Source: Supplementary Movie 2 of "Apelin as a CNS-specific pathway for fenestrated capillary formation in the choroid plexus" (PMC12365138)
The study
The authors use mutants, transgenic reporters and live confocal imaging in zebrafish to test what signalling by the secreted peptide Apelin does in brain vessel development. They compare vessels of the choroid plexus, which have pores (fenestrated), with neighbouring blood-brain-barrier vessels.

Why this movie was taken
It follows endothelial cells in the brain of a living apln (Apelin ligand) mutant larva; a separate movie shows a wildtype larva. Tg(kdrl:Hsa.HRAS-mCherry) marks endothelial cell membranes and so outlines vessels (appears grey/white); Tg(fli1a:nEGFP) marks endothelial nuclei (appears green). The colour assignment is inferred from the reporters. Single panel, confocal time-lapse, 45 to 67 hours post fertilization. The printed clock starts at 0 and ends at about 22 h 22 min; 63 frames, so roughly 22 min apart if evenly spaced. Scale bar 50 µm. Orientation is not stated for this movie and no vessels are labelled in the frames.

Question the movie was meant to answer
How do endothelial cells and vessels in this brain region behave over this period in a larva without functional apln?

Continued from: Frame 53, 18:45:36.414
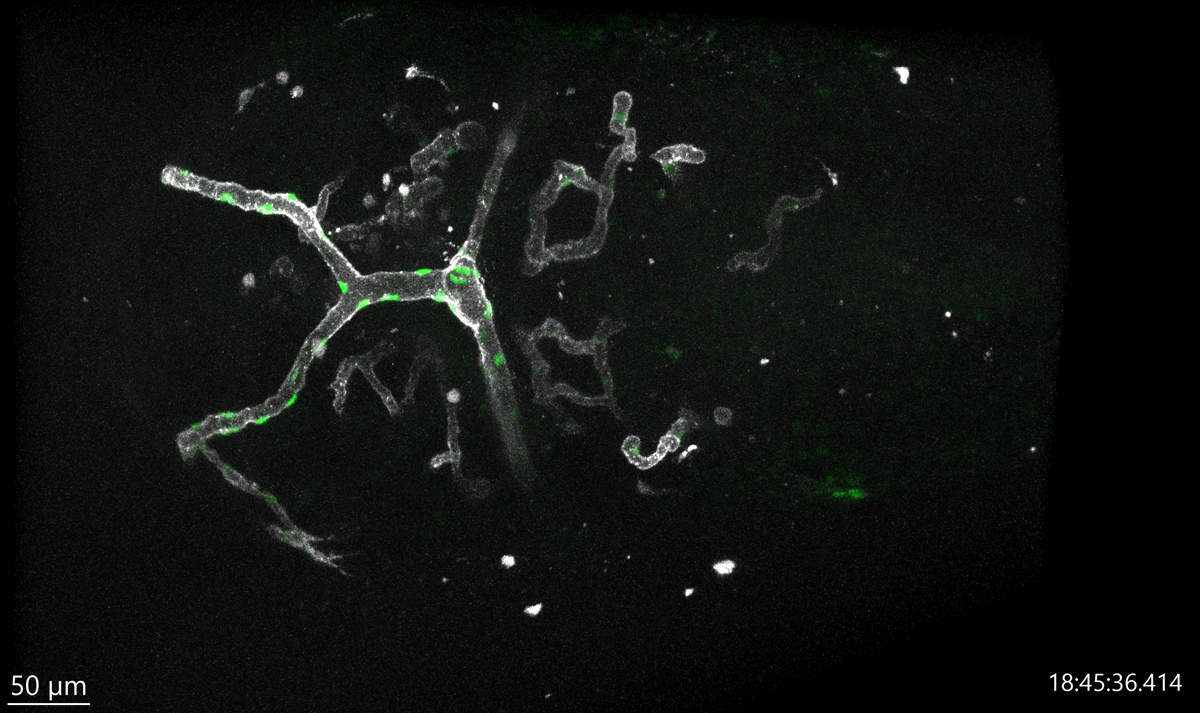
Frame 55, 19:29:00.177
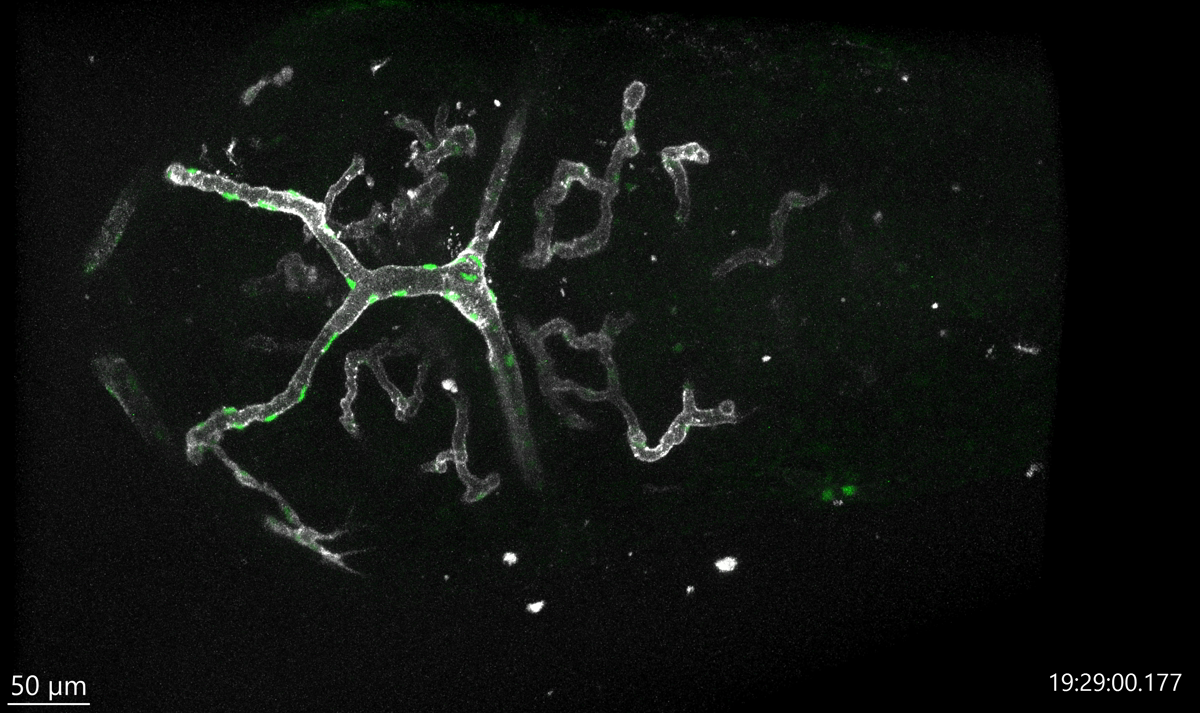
The apln mutant endothelium probably now builds a branch at the bent MsV, the best sprouting candidate so far. The curved process grows to roughly 40 µm over 43 minutes, keeping its base on the vein and paired edges suggestive of a tube. This gradual extension follows a fine spike at the same site, so tip-cell-led outgrowth fits. A neighbouring midbrain vessel meanwhile pushes out its own blunt process toward it. Still, rising tissue could expose more of both.

The slender vessel's filopodia-like processes rearrange but gain little length, so that tip probes without clear advance. Similar filopodia-rich processes flank both MsVs in the wildtype.

Elsewhere the network becomes more continuous: one hindbrain loop joins a neighbouring hooked vessel by 19:07. Fusion is possible, but two broad, blurred, mirror-image vessels also appear in front of the MsV ends, as they do in the wildtype, pointing again to existing vessels entering the imaged depth.

At the crossing, the rounded profile loses definition as its paired nuclei move apart, consistent with folded wall opening or shifting depth. A short HRAS-mCherry-rich projection appears at 19:29 on the bent-side MCeV rather than on the rear midline wall, so it is a poor candidate for a late DLV.

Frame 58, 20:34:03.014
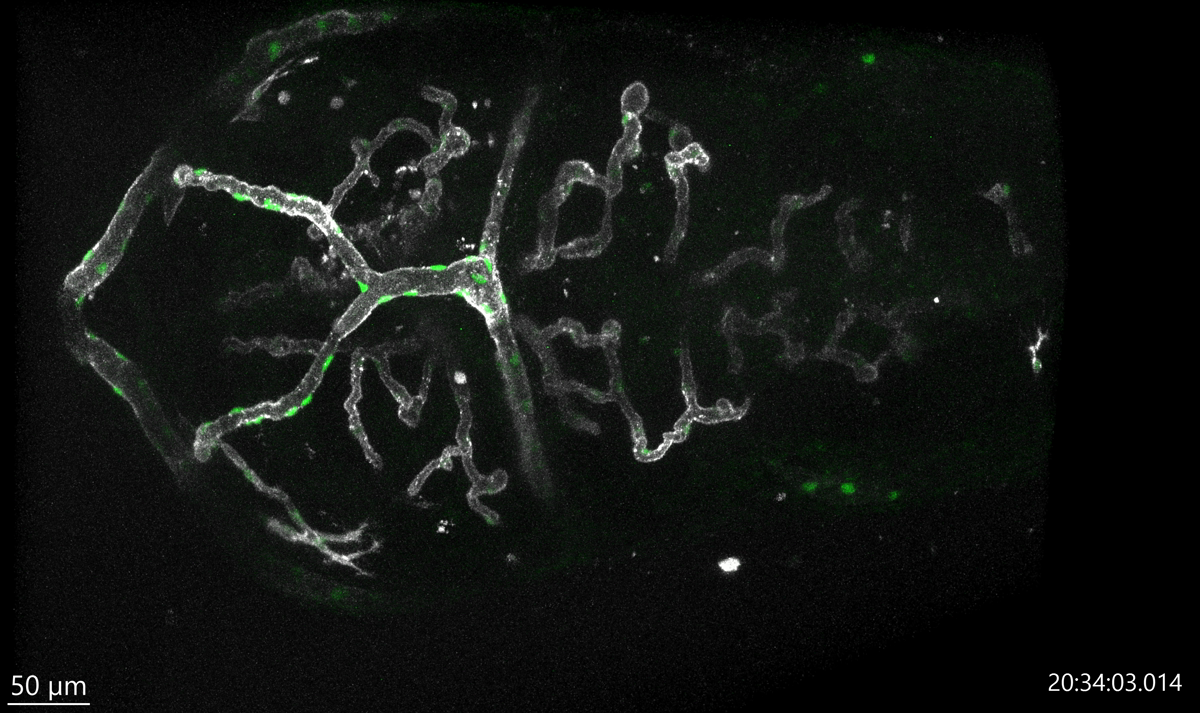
The apln mutant endothelium's branch at the bent MsV now links with a neighbouring midbrain vessel. At 19:50 its far end forks, while the neighbour's curved process, with a nucleus near its tip, has come to within roughly 20 µm. By 20:12 the two are continuous, forming an arch of about 50 µm that persists. Two blind ends closing a gap over successive frames fit sprout fusion, although overlap or a loop rising into view remains possible and no shared lumen is resolved.

Other vessels fill in together. More hindbrain vessels emerge far behind the crossing, and the mirror-image vessels in front prove to be broad, nucleated tubes converging at the midline. Their position suggests the prosencephalic arteries, which meet at the forebrain choroid plexus in other work (PMC10229134). Both MsVs end beside them and probably connect, as in the wildtype, so these large vessels form without Apln.

One arm develops a narrow waist near the crossing by 20:12, next to a wider segment where nuclei gather; cell rearrangement is plausible. The projection near the crossing vanishes by 19:50, so it was no sprout. The midline behind the junction remains without a DLV, while the wildtype one is by now a broad tube joined to both PCeVs.

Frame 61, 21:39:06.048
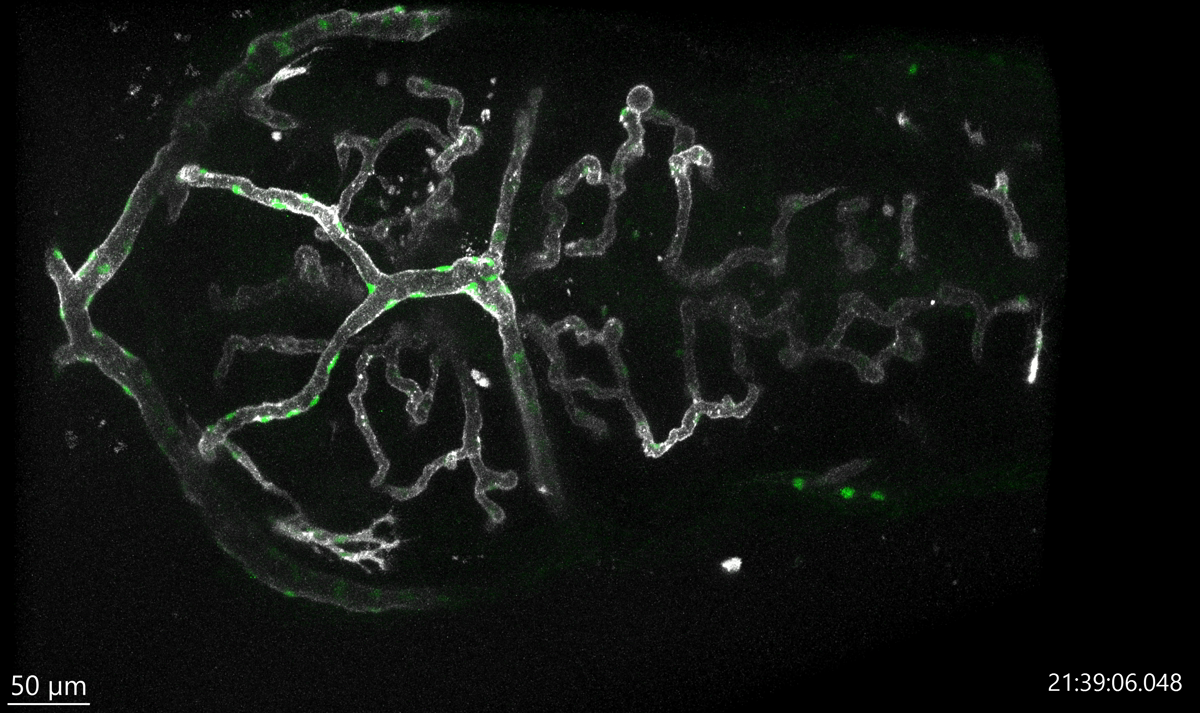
The apln mutant endothelium now yields another sprouting case: two blind-ended midbrain vessels beside one MsV converge, their gap shrinking gradually from about 25 to 10 µm. Tips nearing each other before fusion would fit, but they have not visibly joined, and depth change could narrow the gap.

At one lateral margin of the hindbrain, a slender HRAS-mCherry process about 40 µm long becomes visible beside three bright nuclei. It lies where a wildtype PCeV comes up, so it may be a late or stunted PCeV, still far from the midline; the wildtype PCeVs are already broad tubes joined to the DLV. A depth shift could also explain its appearance.

One hindbrain loop looked closed on its near side, yet by 21:17 it separates into two blunt ends. Pruning is possible, but the vessels may only have overlapped in depth.

The slender vessel's tip bunches its filopodia-like processes into a more compact, branched front, advancing only slightly. At the narrow-waisted arm, the abrupt step softens into a taper, consistent with continuing cell rearrangement. The broad tubes in front now join at the midline, with two short stubs by 21:17, while distant vessels fill in simultaneously; existing vessels entering view remain likelier than rapid angiogenesis.

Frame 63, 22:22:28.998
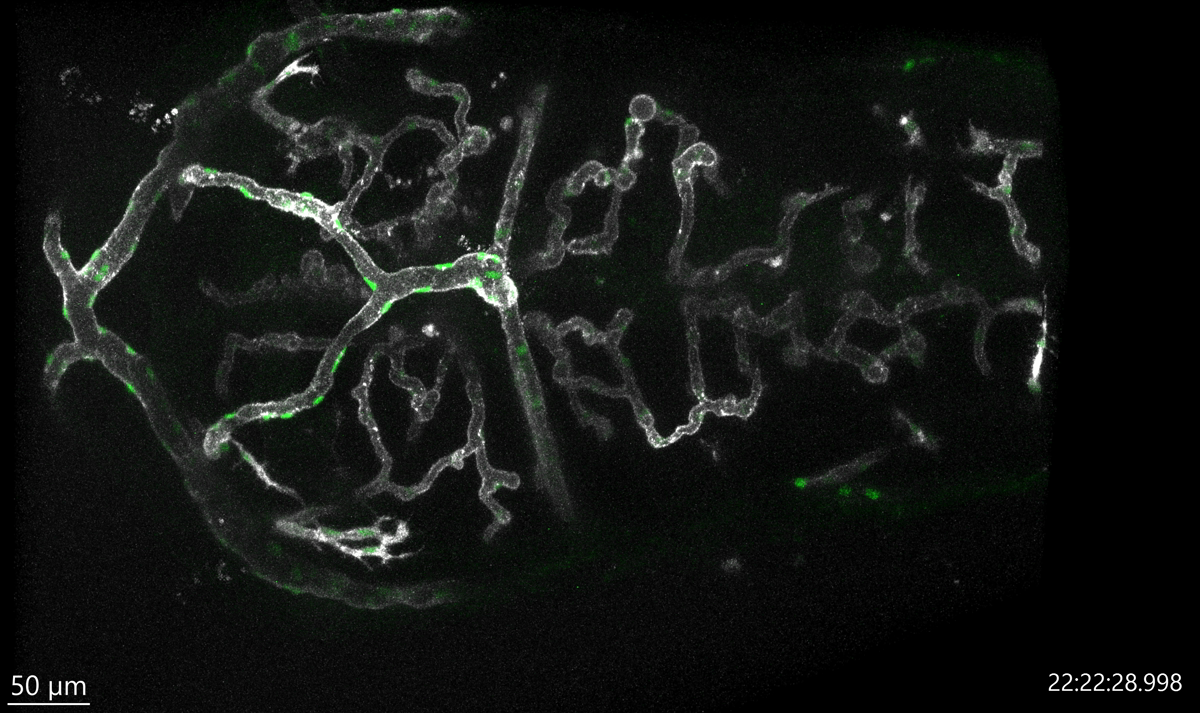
The apln mutant endothelium ends the movie, at about 67 hpf, with a connected and still remodelling network but no DLV. Its junction holds a cluster of nuclei and, at 22:22, HRAS-mCherry-rich membrane gathers into a rounded bulge that restores an abrupt step on the narrow-waisted arm, so the taper I described was transient. Cells accumulate and crowd here rather than leaving along the hindbrain midline. The possible PCeV at the lateral margin is now about 55 µm long and remains far from the midline. In the wildtype larva, a broad DLV meets both PCeVs in a choroid plexus loop.

Other angiogenesis continues. On the bent-arm side, a hooked vessel's blind end now looks continuous with the segment it faced, and on the other side two nearby ends also appear to touch. Both fit anastomosis, but no shared lumen is resolved and overlap in depth remains possible. The slender vessel's front draws its fine processes into a shorter, ring-like tip, rearranging rather than advancing.

A hollow membrane sphere, roughly 15 µm wide, persists on one hindbrain vessel and resembles a kugel; the wildtype carries one too, so it is not a sign of Apelin loss. Loss of Apln thus spares endothelial motility, and in this single larva the deficit falls on the fenestrated hindbrain vessels.

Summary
Endothelial cells extend brain vessels by sprouting and reshape them by moving within tube walls and shifting contacts. In this apln mutant, an X-shaped junction, probably the mesencephalic veins (MsVs) in front and middle cerebral veins (MCeVs) behind, exists at 0:00 and stays connected throughout. The event that fails is outgrowth from its rear wall: no dorsal longitudinal vein (DLV) leaves it at any time. In the wildtype movie the DLV reaches about 60 µm at 0:00, about 120 µm by 4:41, forks by 7:34 and is joined to both posterior cerebral veins (PCeVs) by 17:40. Meanwhile the mutant junction smooths its crowded membrane by 4:41, lengthens its midline segment, and narrows then reopens the bent MsV between 7:55 and 13:20. At that bend a branch emerges by 18:45 and joins a neighbour by 20:12. Thinner hindbrain vessels vanish within 90 minutes and return mostly after 17:00, as in the wildtype, so they probably left and re-entered the imaged depth.

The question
Yes, for one larva of each genotype. Without functional apln, endothelial cells keep broad tubes connected (0:00, 7:34, 15:52), move along walls, extend fine processes (19:29) and branch from an MsV. They do not build the DLV, and the only PCeV candidate is a short lateral process late on (21:39, 22:22). The barrier-type MsVs, MCeVs and midbrain vessels are present. The vessels that go missing are the fenestrated ones of the hindbrain choroid plexus, as identified in other work (PMC13078597, PMC7840183). Depth is an unlikely cause for the DLV, because the junction it leaves from stays in view. It is less certain for the PCeVs. Growth of thinner vessels cannot be measured, and how often the DLV is missing in mutants is not shown.

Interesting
First, the sprouting failure is selective: an MsV still branches while the DLV never starts. Sprout-specific need for Apelin, or a cue supplied near the hindbrain, could explain it; I am fairly sure of the absence, not the cause. In the zebrafish trunk, neural rather than vascular apln guides tip cells (PMC11225789). Restoring apln in either tissue and scoring many siblings would test it.

Second, nuclei and membrane gather at the junction late on (18:45 to 22:22). These may be would-be DLV cells that stay behind; confidence is low. In larvae lacking vegfab and vegfc, which also lose the DLV, MCeV cells shift to the MsV instead (PMC13078597). Photoconverting MCeV cells in apln mutants would show where they go.

Third, the bent MsV's base changes from roughly 10 to 15 µm, back to 11 to 12 µm, then to 14 µm within hours while staying connected. I am fairly sure of the change, not of flow as its driver. Tracking labelled blood cells, or reversibly slowing the heart, would test it.

